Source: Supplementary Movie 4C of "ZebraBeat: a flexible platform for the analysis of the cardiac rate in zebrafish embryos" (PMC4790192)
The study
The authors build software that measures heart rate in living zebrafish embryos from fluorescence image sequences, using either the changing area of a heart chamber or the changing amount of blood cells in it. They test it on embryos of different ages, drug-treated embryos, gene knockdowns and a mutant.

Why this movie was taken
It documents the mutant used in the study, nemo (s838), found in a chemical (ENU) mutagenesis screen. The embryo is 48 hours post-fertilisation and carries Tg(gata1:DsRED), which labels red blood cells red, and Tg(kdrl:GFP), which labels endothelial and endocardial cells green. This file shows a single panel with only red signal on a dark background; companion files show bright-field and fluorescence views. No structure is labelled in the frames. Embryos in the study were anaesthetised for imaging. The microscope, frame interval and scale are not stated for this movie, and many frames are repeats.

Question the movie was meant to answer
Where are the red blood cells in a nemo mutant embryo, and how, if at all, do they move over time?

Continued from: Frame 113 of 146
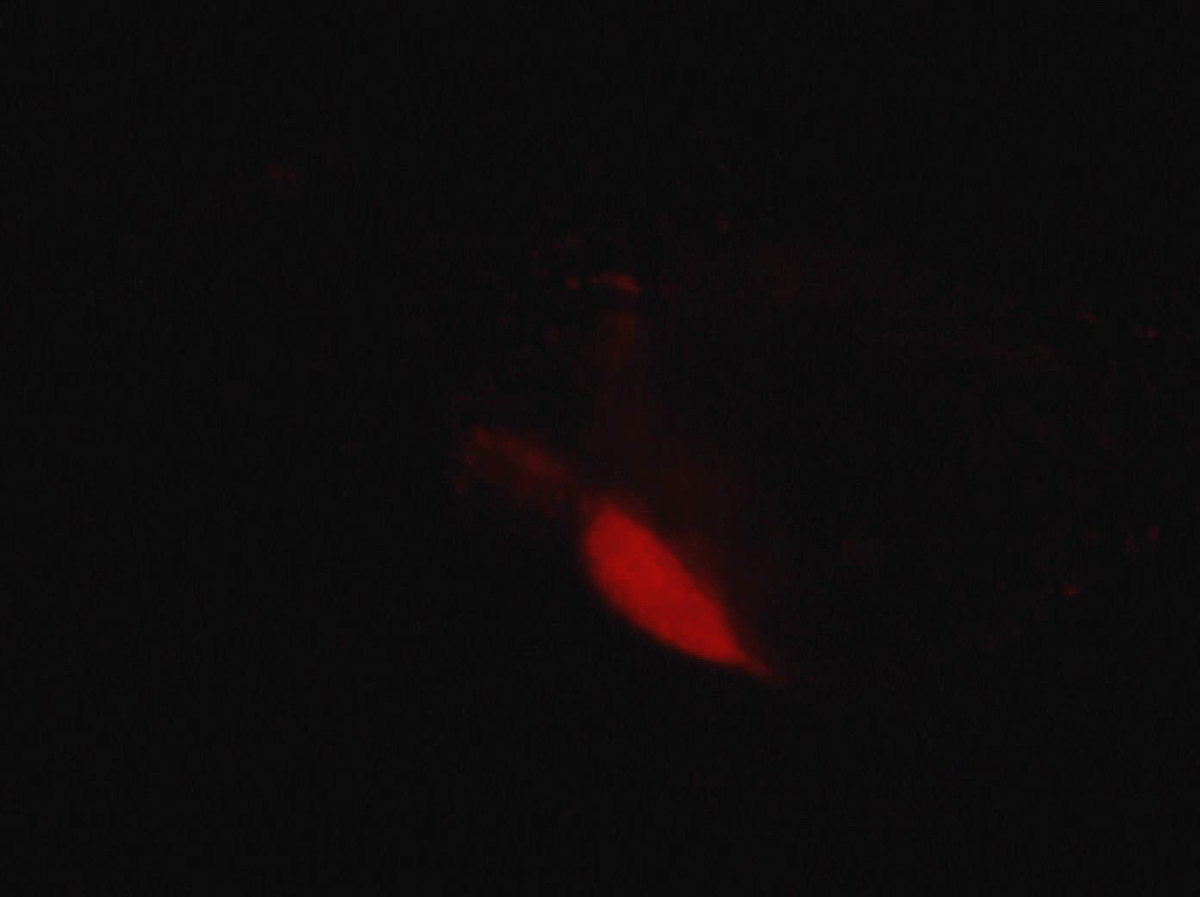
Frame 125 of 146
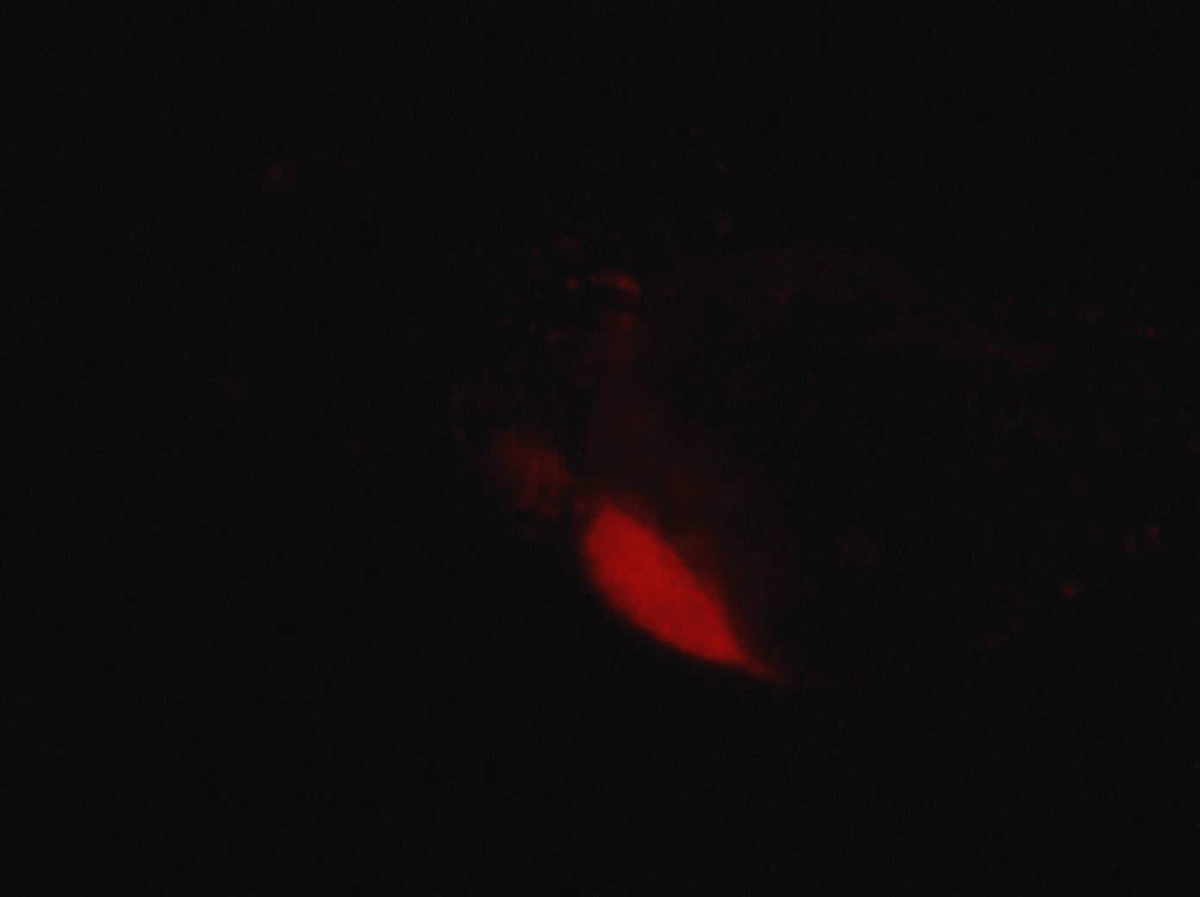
The heart chamber probably completes another relaxation and contraction, this time drawing in its far side instead of flattening against one wall. The erythrocytes form a compact band at frame 115 and spread into a broad, rounded, grainy patch by 119. By 123 they are confined to a short, dimmer cluster beside the venous inflow; 125 appears to repeat that picture. The far edge retreats much more than the near edge advances, so the cell-filled space shortens toward the pool.

At frame 113 the narrowing was across the band, so the squeezed state varies in shape. Different phases of one beat caught by sparse frames could explain this, as could uneven contraction or a twisting heart.

The cluster has about a third less signal than at 119, and the pool spreads by more than 4% in the same step, mainly on its yolk-facing side, after narrowing while the heart was wide. Cells pushed back into the inflow would explain both, although a heart that deforms the pool while its cells leave focus could mimic it. The arc and vessels gain no signal, so the beat still gives no visible forward output.

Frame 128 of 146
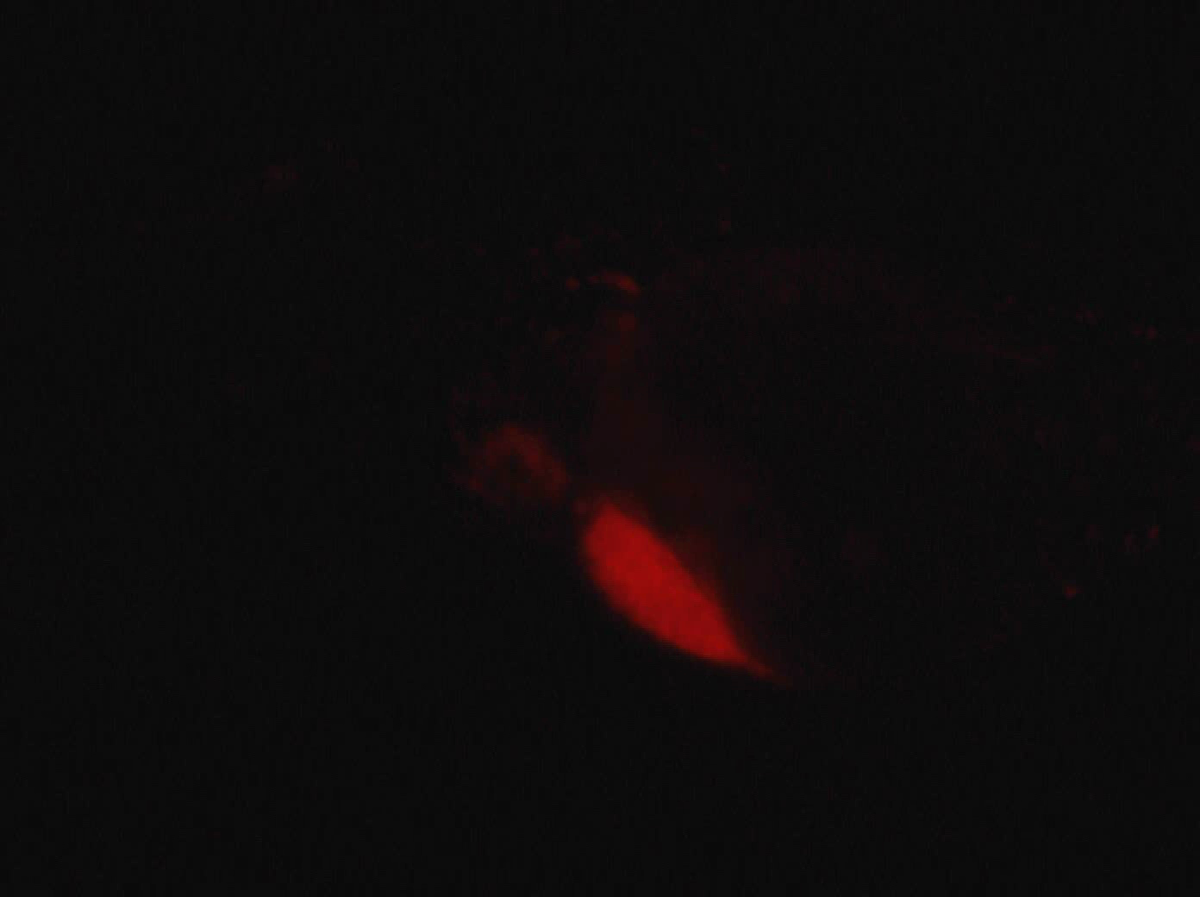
The chamber probably relaxes again, and its few erythrocytes spread into an arch around a core with few labelled cells. At frame 125 they form a short cluster beside the venous inflow; by 128 they curve along the dorsal margin and down the side away from the pool, leaving the middle dim. This resembles the ring at frame 49, which I called a passing arrangement; its return suggests that it may be a recurring phase of the beat. Cells carried along the wall while plasma occupies the centre would produce it, but so would a bent lumen, with cells spread from one chamber into the next.

The heart's group regains about a quarter of its signal, and the pool shrinks by about 3% in the same step. Some cells may therefore have re-entered from the inflow, as an inlet open in both directions would allow. Cells returning to focus while the pool recoils would look similar. The haze at the pool's mouth and the arc stay unchanged, and no bolus can be followed across.

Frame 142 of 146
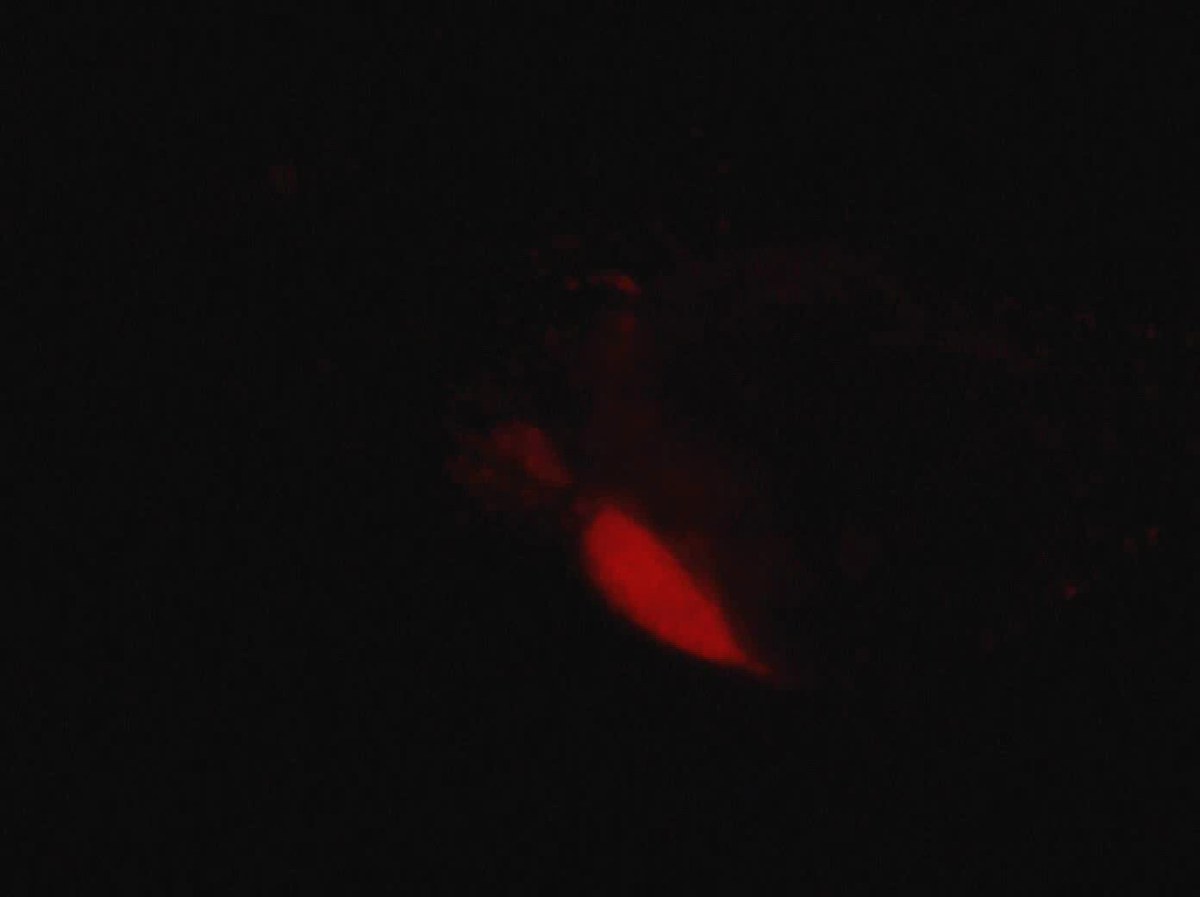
The heart probably goes through one more relaxation and squeeze, then begins to reopen, still handling the same few erythrocytes. The arch of frame 128 fills in to a rounded, grainier patch by 133 and 137, so its dim core was at least partly reoccupied by cells. By 140 the cells have gathered into an oblique band whose near end reaches toward the pool's mouth. At 142 the cells on that side remain dense, while loose clumps reappear on the far side and the group regains most of its signal.

A dense part beside the inflow and a sparse part beyond it could mean that the group spans two compartments, perhaps atrium and ventricle, so my single-chamber reading may be too simple. One unevenly relaxing chamber would look similar without the endocardial label.

The pool narrows a little as the group fills, widens by 2 to 3% at 140 and narrows again by 142, and the arc and vessels gain no signal. Across repeated beats, then, erythrocytes or the pressure they transmit move back and forth between heart and inflow with no visible net circulation, though the movie cannot separate weak contraction from obstruction or leaky valves.

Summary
In a normal 48-hour embryo, the heart draws erythrocytes from the venous inflow over the yolk and ejects them into the arteries. In this nemo mutant, the heart probably beats but moves almost no blood onward. Most gata1:DsRED erythrocytes stay packed in one tapered pool, which companion views place over the front of the yolk and the authors assign to the inflow-tract region. A small group inside the heart alternates between a broad patch (1, 68, 83, 104, 119, 137) and a narrower or smaller form (44, 58, 75, 87, 100, 109, 123, 140). The pool does not drain or grow from start to end, but it pulses slightly in antiphase: it spreads when the heart's group shrinks, by up to about 8% of its area at 44 and again at 58, mainly toward the yolk, and narrows as the group refills. The two signals are strongly opposed across the 32 distinct pictures (correlation about -0.9), while the arc does not follow them. This fits cells sloshing between heart and inflow, or a pool deformed by the beating heart. The vessels in view stay nearly empty. Repeated frames and an unknown interval prevent any rate estimate.

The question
The movie answers this well for position and partly for movement. Most labelled erythrocytes lie in the dense pool, a few in the heart, and very few in the arc and scattered spots (1, 49, 104 and 142). Movement is confined to the heart's group and the edges of the pool, best seen in 39 to 44, 58 to 62, 100 to 104 and 119 to 128. It is to-and-fro: no vessel gains cells, so I see no circulation of erythrocytes. The file holds 32 distinct pictures, so holds such as 87 to 89, 100 to 101, 109 to 113 and 123 to 125 are not evidence of a sustained contraction. The movie does not identify the chambers, trace single cells between pool and heart, measure rate, or separate weak contraction from obstruction or leaky valves. Without a wild-type sibling, it cannot show that the mutation causes the pooling.

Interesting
First, the pool and the heart change in opposite directions, and the signal gained around the pool is about as large as that lost by the heart's group. Backflow through an unsealed inlet is the simplest reading, with moderate confidence; stretching of the pool together with focus changes is the main rival. Reversing flow at the atrioventricular canal is normal before valves form (PMC2773122), so some backflow within the heart would not by itself be a mutant feature; what stands out is the lack of visible forward output. Photoconverting a patch of pool cells would show whether they enter the heart, and a fluorescent dextran would reveal plasma flow.

Second, erythrocytes twice surround a dim core (49, 128). They may travel along the wall around plasma, or occupy a bent lumen. I have low confidence, because focus could contribute. Fast light-sheet imaging with kdrl:GFP would distinguish these.

Third, the narrowed state varies: the group flattens across its axis at 109, shortens toward the pool at 123, and at 142 has a dense part and a sparse part. Contraction could be uneven, or atrium and ventricle could be beating at different phases. I have low to moderate confidence, as sparse sampling could mix beat phases. Cardiac calcium imaging with wall tracking, alongside wild-type siblings, would test coordination.

